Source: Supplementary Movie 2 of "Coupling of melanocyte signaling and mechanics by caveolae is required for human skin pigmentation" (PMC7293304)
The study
The authors grow normal human epidermal melanocytes (pigment cells) alone, with keratinocytes, or in reconstructed epidermis. They use siRNA to deplete caveolin-1, a main component of caveolae (small plasma membrane invaginations), and test what caveolae do in melanocyte signalling, mechanics and pigmentation.

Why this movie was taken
It is the control for time-lapse films of melanocyte shape. Melanocytes were treated with non-targeting siRNA (siCtrl) for 72 h and co-cultured with keratinocytes for 14 h before imaging; a companion movie shows caveolin-1 siRNA. The paper uses it for a melanocyte not in direct contact with keratinocytes, and to draw the cell boundary over time. Single panel, transmitted light (40x dry objective, 200 ms exposure), with no fluorescent marker, so grey levels do not report a particular protein. One image every 5 min for 4 h; the printed clock runs from 00:00 to 04:00 (h:min). Playback 7 frames/s. Scale bar 20 µm.

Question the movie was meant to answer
How does the outline of a control melanocyte, including any protrusions, behave over 4 h in co-culture without direct keratinocyte contact?

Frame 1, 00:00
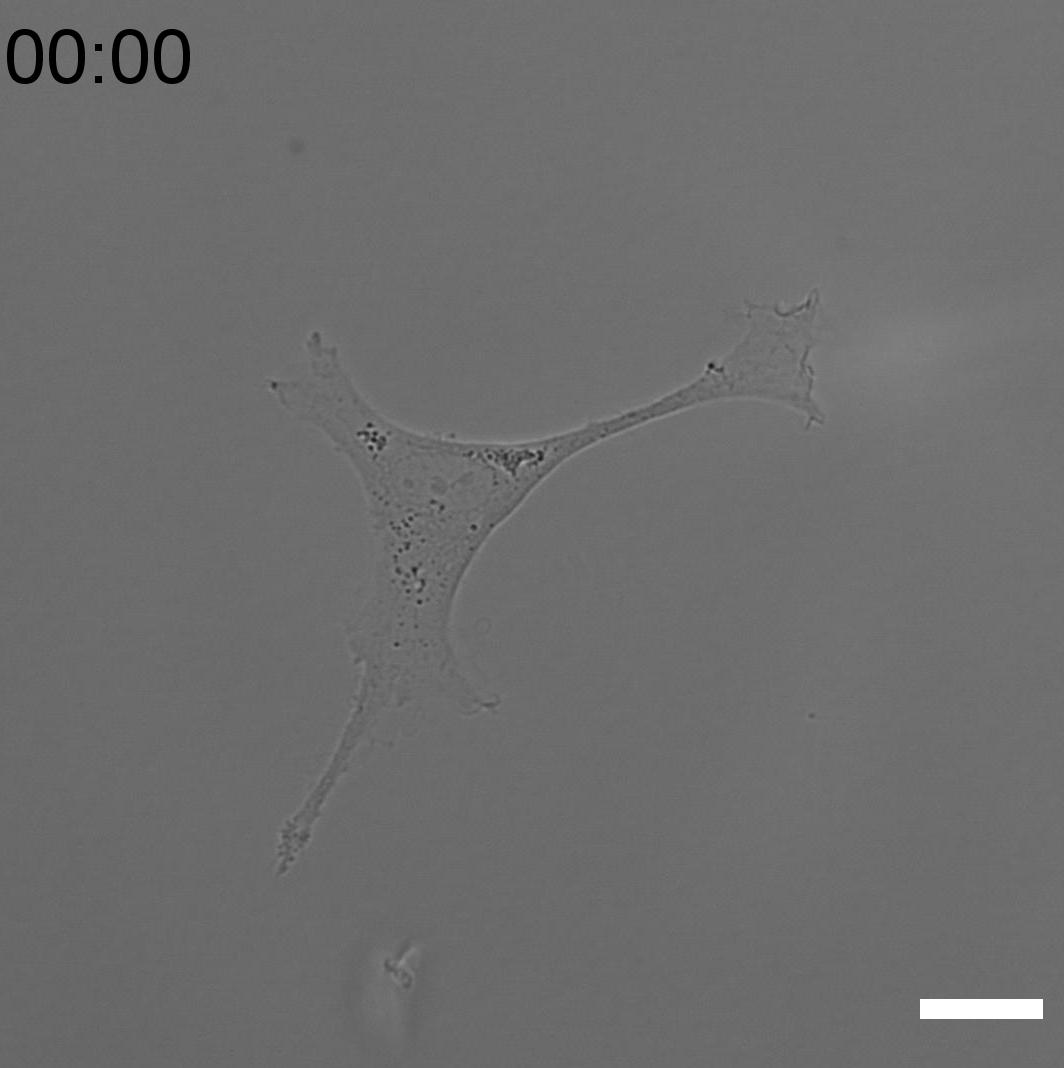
This melanocyte is a neural crest-derived pigment cell, which in epidermis extends dendrites to pass melanin to keratinocytes. In such cells generally, actin polymerisation pushes lamellae and ruffles forward, microtubules support the dendrites, and actomyosin pulls against substrate adhesions to retract weaker arms. In mouse melanocytes, melanosomes move inward on microtubules and outward mainly by myosin-Va on dynamic actin [PMC4131108]. Caveolae flatten or re-form as membrane tension changes and organise signalling, so they could influence which protrusions persist. Non-targeting siRNA should leave caveolin-1 intact here, making this the baseline. No keratinocyte in view touches the cell, so any keratinocyte influence would have to be soluble, carried by vesicles such as exosomes, which act on melanocytes in culture [PMC4491833], or passed through the shared substrate.

The cell is well spread and already multipolar. One arm, about 45 µm long, narrows to a stalk and opens into a thin fan with a ruffled, spiky rim, probably an active lamella. A short forked arm projects from the opposite side of the body, while the lower body forms a broad, faint lamella beside a slender process with a granular tip, possibly a trailing or retracting arm. Smooth concave edges between the arms suggest cortical tension between anchored ends. The nucleus, with visible nucleoli, lies near the junction of the upper arms; dark granules cluster around it and at the arm bases, probably melanosomes, though unlabelled light cannot exclude other vesicles. Direction of movement cannot yet be judged.

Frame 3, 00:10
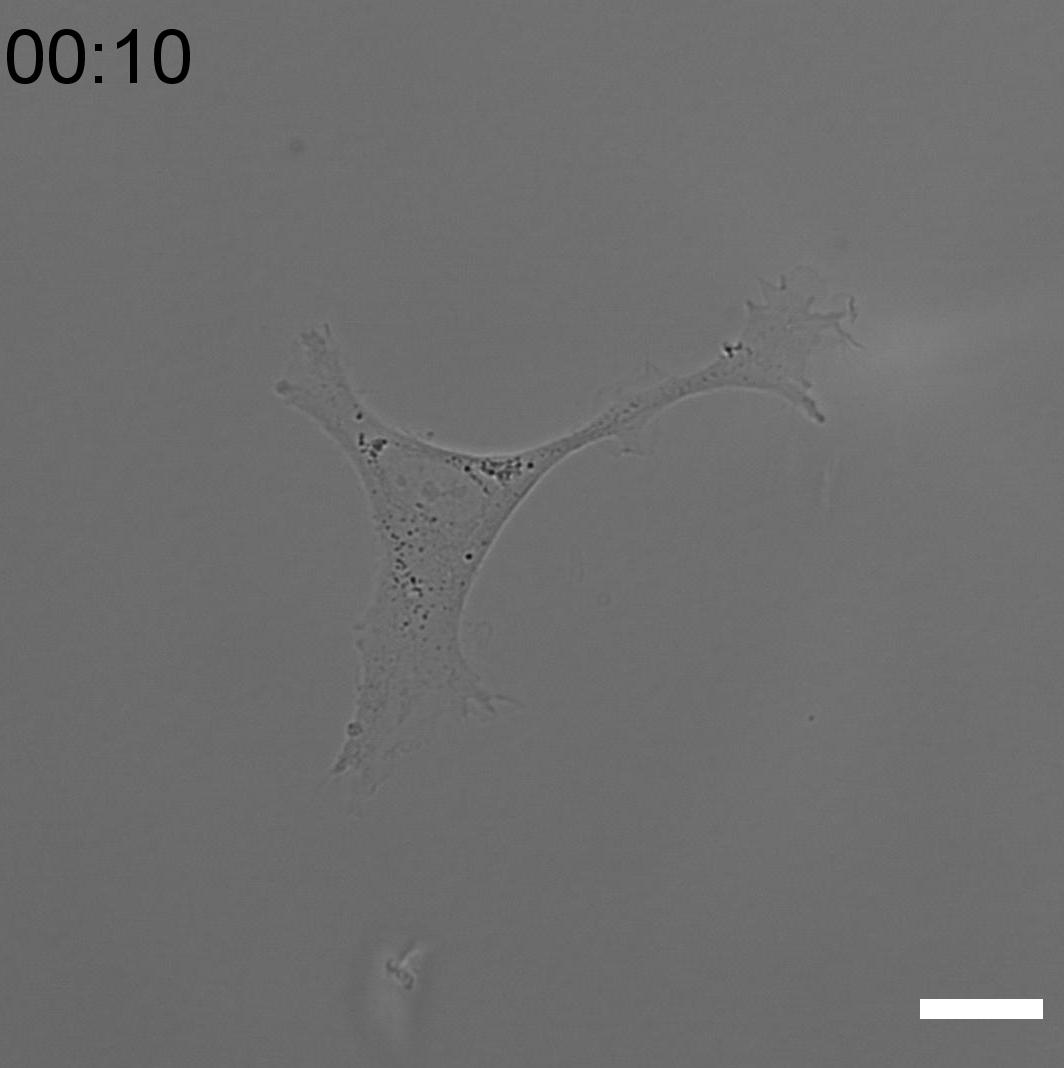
The melanocyte is pulling in one arm while extending others. The slender lower process shortens by about 19 µm, slightly more in the first five minutes than in the second, and its granular tip gathers into a small knob against the body. This confirms the earlier suspicion of a retracting arm. A pull of about 2 µm/min sustained over both steps fits actomyosin contraction with progressive loss of adhesion, though a faster recoil within either step could be missed. Beside it, the faint lamella spreads several micrometres outward, so this end is not simply withdrawing.

The opposite fan advances roughly 6 µm and its rim breaks into separate spikes, while its lower corner stays put, probably held by adhesions. By 00:10 the stalk has sprouted small lamellae on both flanks, probably local actin assembly. The granule cluster at the fan base moves outward with the front, but the nucleus barely shifts, so the cell is remodelling its arms rather than clearly migrating.

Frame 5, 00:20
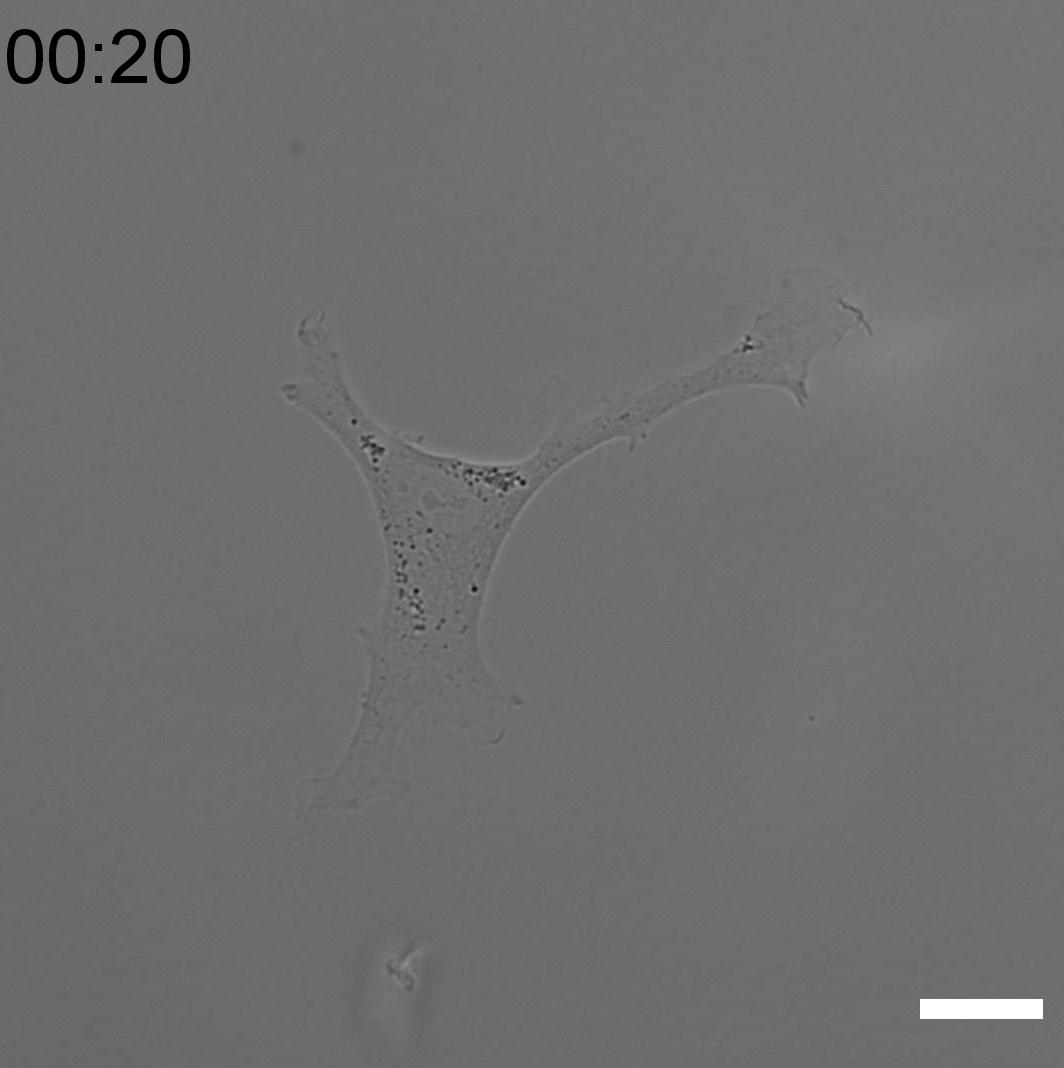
The melanocyte reverses its behaviour at the lower end, replacing the retracted arm with new protrusion. The granular knob is gone by 00:15, probably absorbed into the cell, and a thin lamella advances roughly 10 µm from that site over the full interval. Retraction was therefore local and did not commit this end to being a rear; renewed actin assembly is the likely driver. By 00:20 the front has divided into two lobes around a notch, one way a broad lamella could begin forming separate arms.

The fan's lower corner holds until 00:15, then retreats about 4 µm, which fits an anchoring adhesion giving way under tension. Its spiky upper rim becomes a smoother sheet with a folded, ruffle-like edge. The stalk widens as its upper flank spreads, while the lower flank lamella shrinks to a spike.

The nucleus and edge above it shift only 1.5–2 µm toward the lower end, hinting at, but not establishing, migration that way. One dark granule travels about 5 µm in that direction, exceeding the nuclear shift, so intracellular transport or flow may contribute.

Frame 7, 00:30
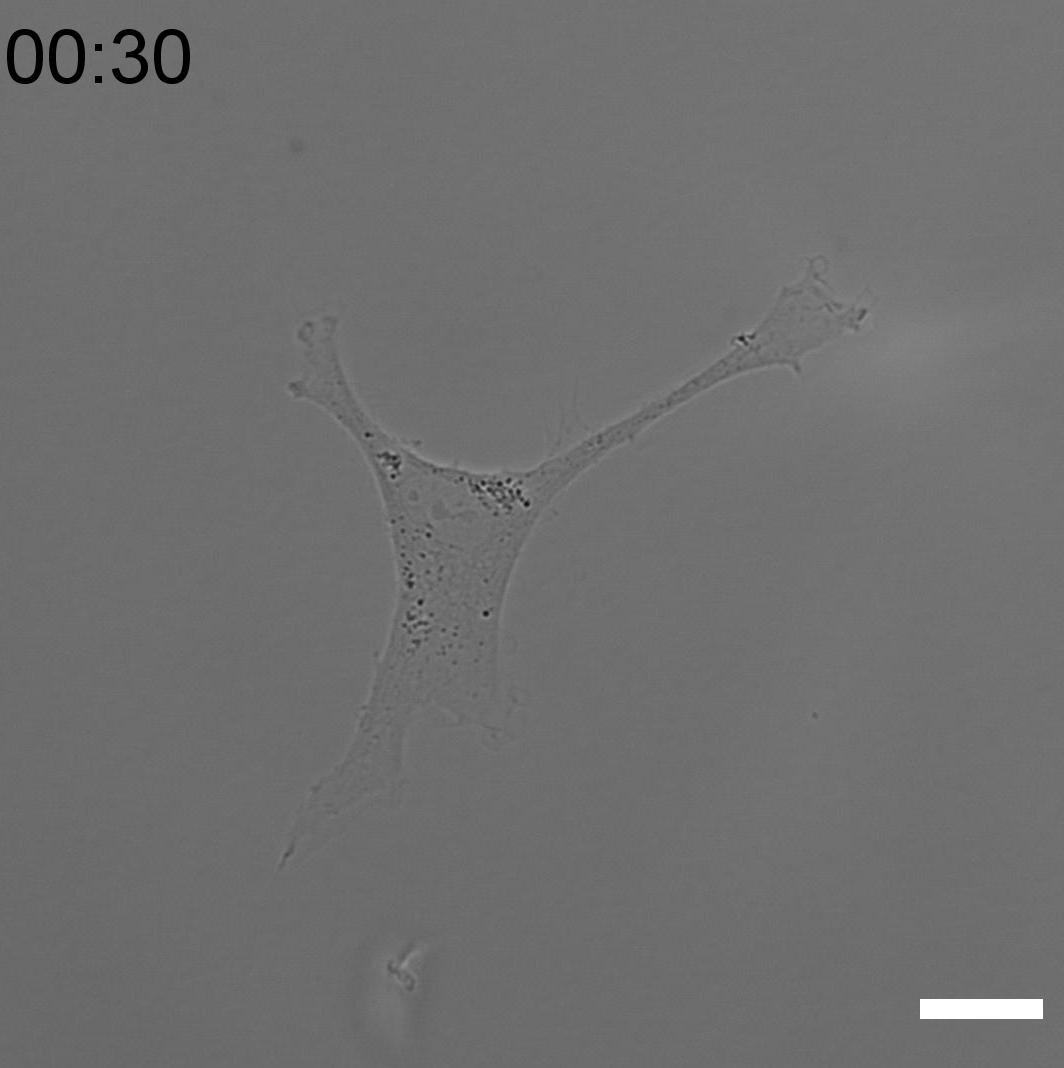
The melanocyte is slimming its long arm while pushing its lower end further out. The stalk loses nearly half its width, reversing its earlier widening, and the lamella on its upper flank gives way to thin threads, probably retraction fibres still attached to the substrate, though filopodia are possible. The fan's lower corner slips another 5 µm or so inward, mostly by 00:25, but the outer tip stays put and a new spike forms on the upper rim. Contraction across the arm between surviving adhesions would narrow it this way without withdrawing it.

At the lower end, one lobe extends about 5 µm and tapers to a point by 00:30, supporting the idea that splitting the lamella seeds a new arm. Thin membrane also fills the concave flank above the other lobe.

The nucleus moves another 2.5 µm, toward the lower end and obliquely toward the fan side, and the neighbouring granule clusters follow. This strengthens the case for slow body translocation, although the upper arm tips remain largely anchored.

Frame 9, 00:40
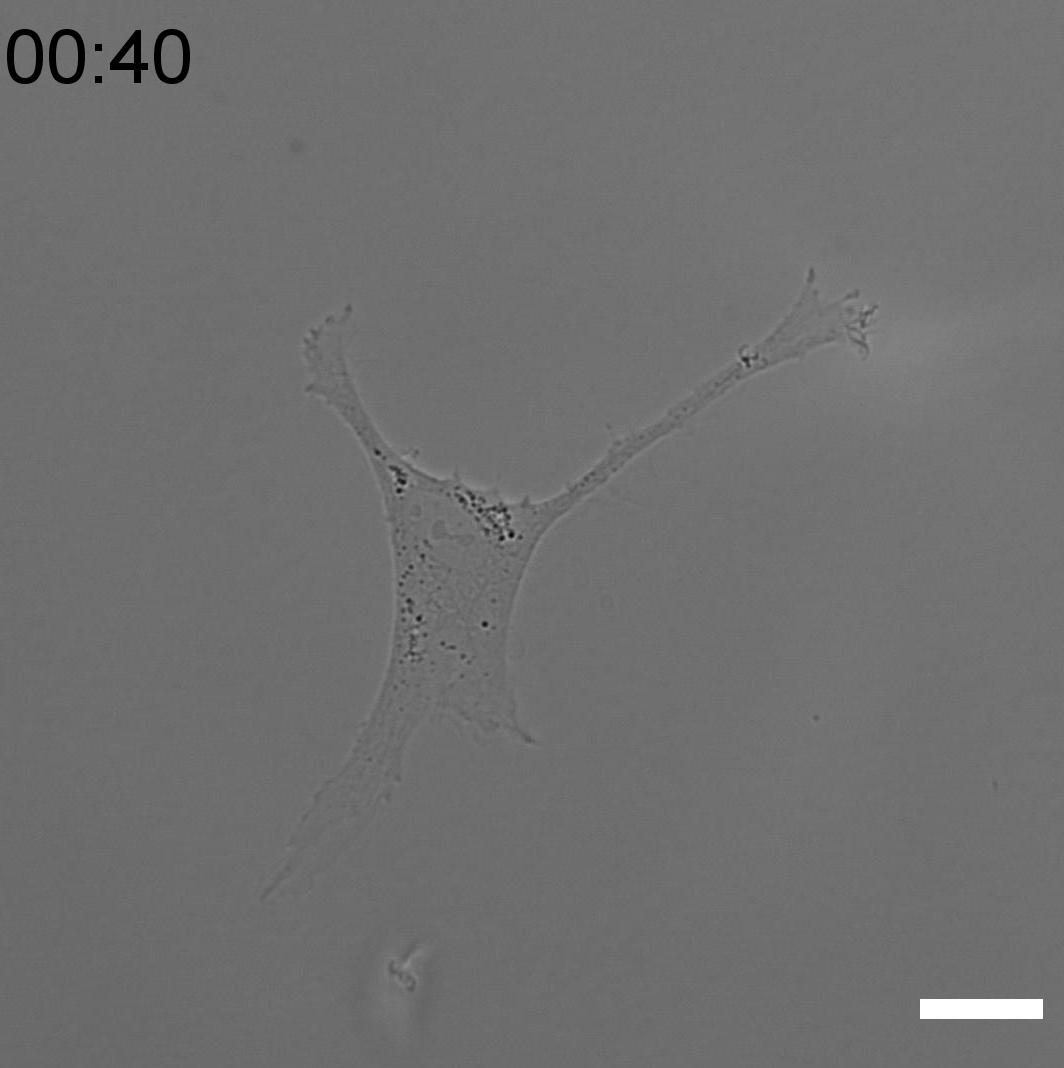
The melanocyte continues shifting its body toward the lower end, between arms that stay anchored. The nucleus advances about 1.5 µm in each five-minute step, and the granule cluster beside it follows. The concave edge behind it recedes and gains short spikes, probably retraction fibres left as membrane pulls off the substrate. Because the fan's outer tip barely moves, the long arm is drawn out by a few micrometres and straightens.

The lower pointed arm lengthens steadily, about 6 µm in all, consistent with sustained actin-driven protrusion. The other lobe pushes out a blunt horn by 00:35, then keeps its tip while its sides draw in to leave a spike. This splits the lower end into two arms of unequal size, as the earlier notch suggested.

The fan narrows, losing its lower corner by 00:35, yet its outer rim still ruffles. The short forked arm also draws in one corner about 3.5 µm while the other extends slightly. Narrowing without withdrawal suggests that contraction and tip adhesion coexist in these arms.

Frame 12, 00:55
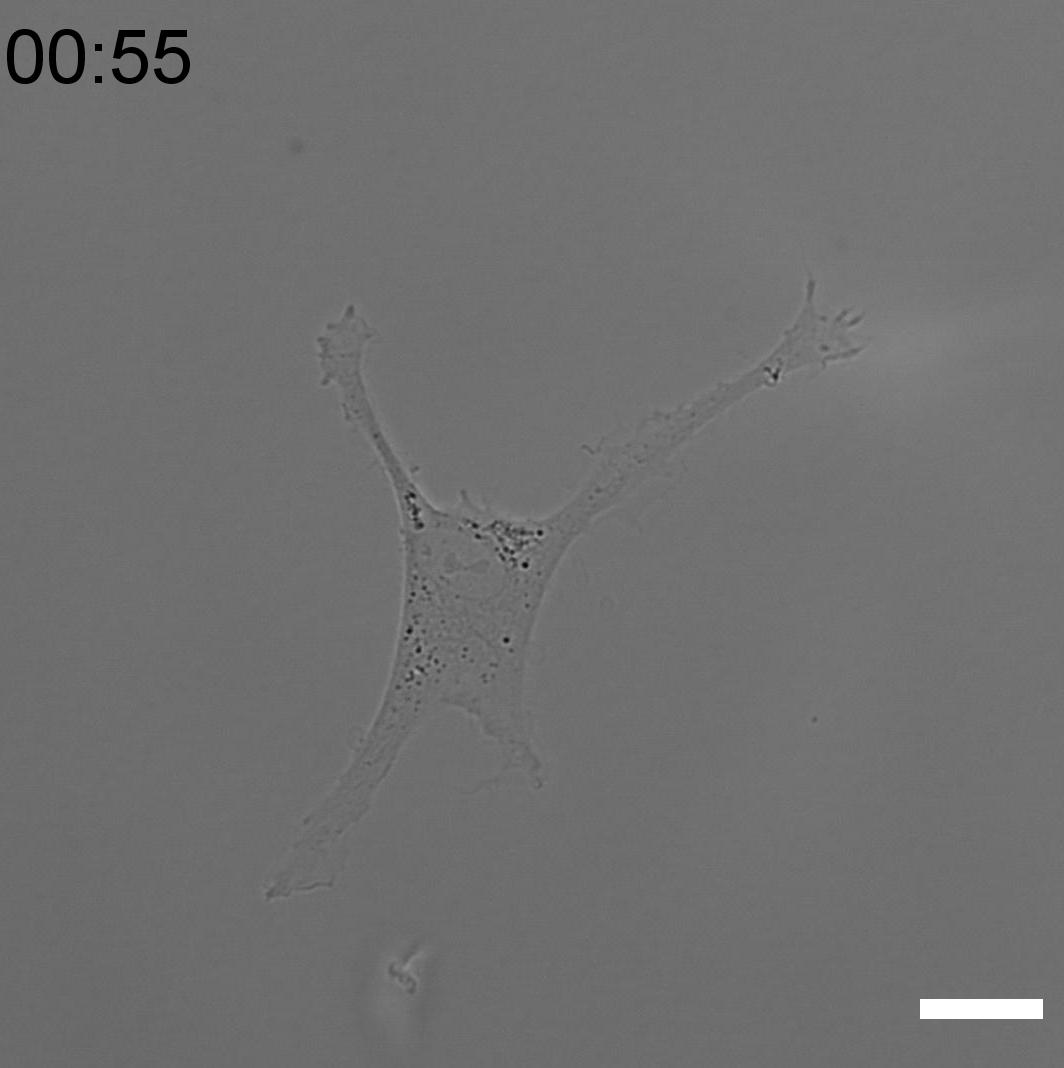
The melanocyte keeps carrying its body toward the lower end, while active protrusion shifts to different arms. The nucleus advances about 6 µm, slightly less in the last step, and the granule clusters beside it follow. The rear concave edge recedes, leaving a spike that is probably a retraction fibre, but the notch between the lower arms hardly moves. The body is therefore shortening toward a fixed front, as contraction against anchored arms would produce.

The lower pointed arm stops lengthening and, by 00:55, opens into a blunt terminal lamella. Its neighbour extends about 7 µm in two bursts separated by a pause, so the smaller arm is now the faster one.

The short forked arm stretches and thins as the body leaves its anchored tip. The long stalk instead almost doubles in width as thin lamellae spread along both flanks, probably through renewed local actin assembly; its earlier slimming was reversible. The granules at the fan base move roughly 5 µm outward and sideways although the rim does not advance, suggesting transport or flow within the arm.

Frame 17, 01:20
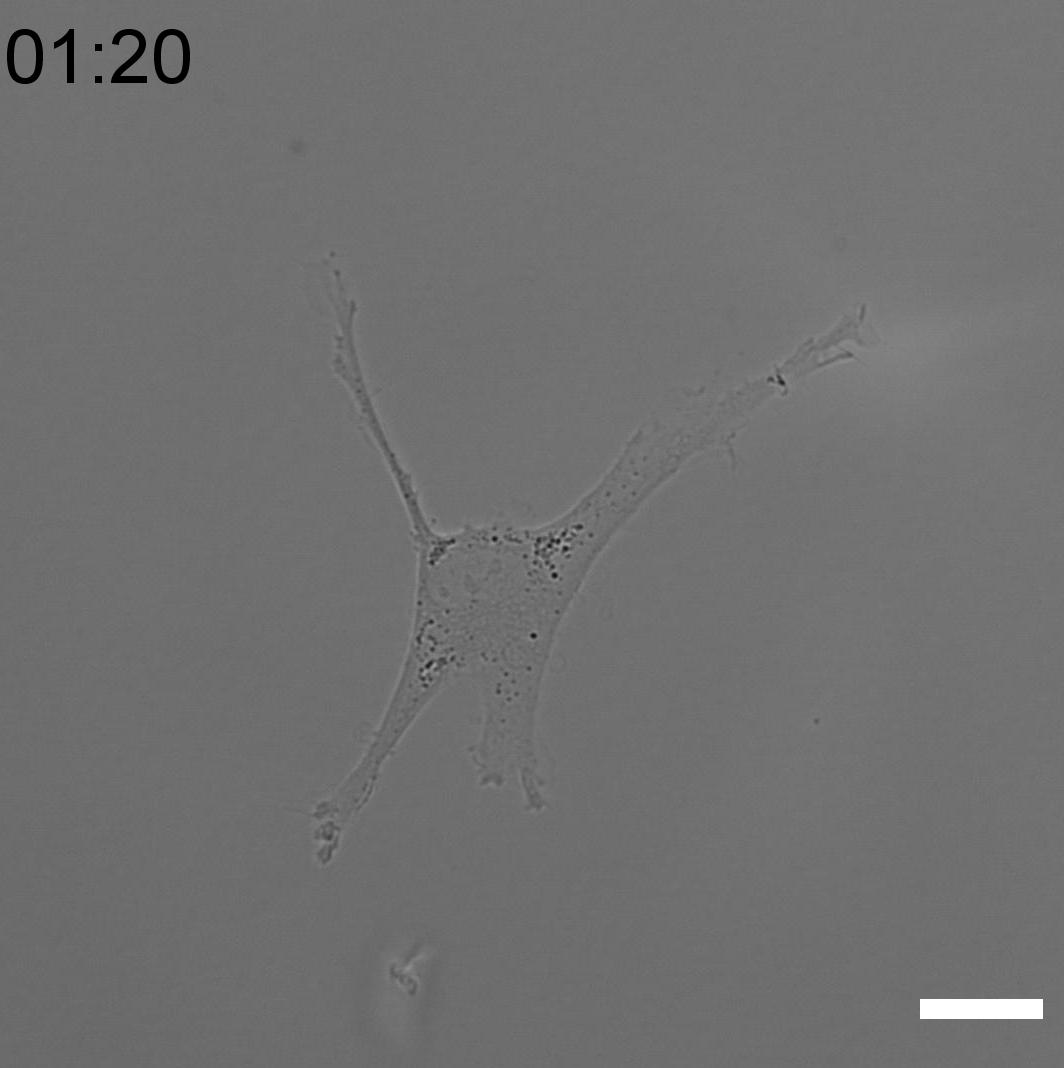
The melanocyte is redistributing its arms: the longest lower arm, recently still growing, loses its hold while others are rebuilt. Its terminal lamella narrows by 01:00, but the tip stays put until 01:15, then recoils about 10 µm in a single step, leaving a crumpled knob and a fine thread beside it. Thinning under tension followed by abrupt release fits adhesion failure under actomyosin pull. At one frame per 5 min the recoil is no faster than the first arm's retraction; what distinguishes it is the long hold beforehand.

The neighbouring lower arm spreads into a square-ended lamella by 01:00, then splits into two tips as the notch beside it deepens by about 5 µm.

The forked arm thins and extends roughly 9 µm beyond its old tip as fine processes, so stretching by the departing body no longer explains all its lengthening. The fan collapses to a narrow, split tip after 01:10, yet its reach holds; meanwhile the proximal long arm widens.

The nucleus advances only about 4 µm, slower than before and obliquely toward the fan side. The granule cluster shifts about 7 µm into the long arm's base, so transport or flow probably adds to body movement.

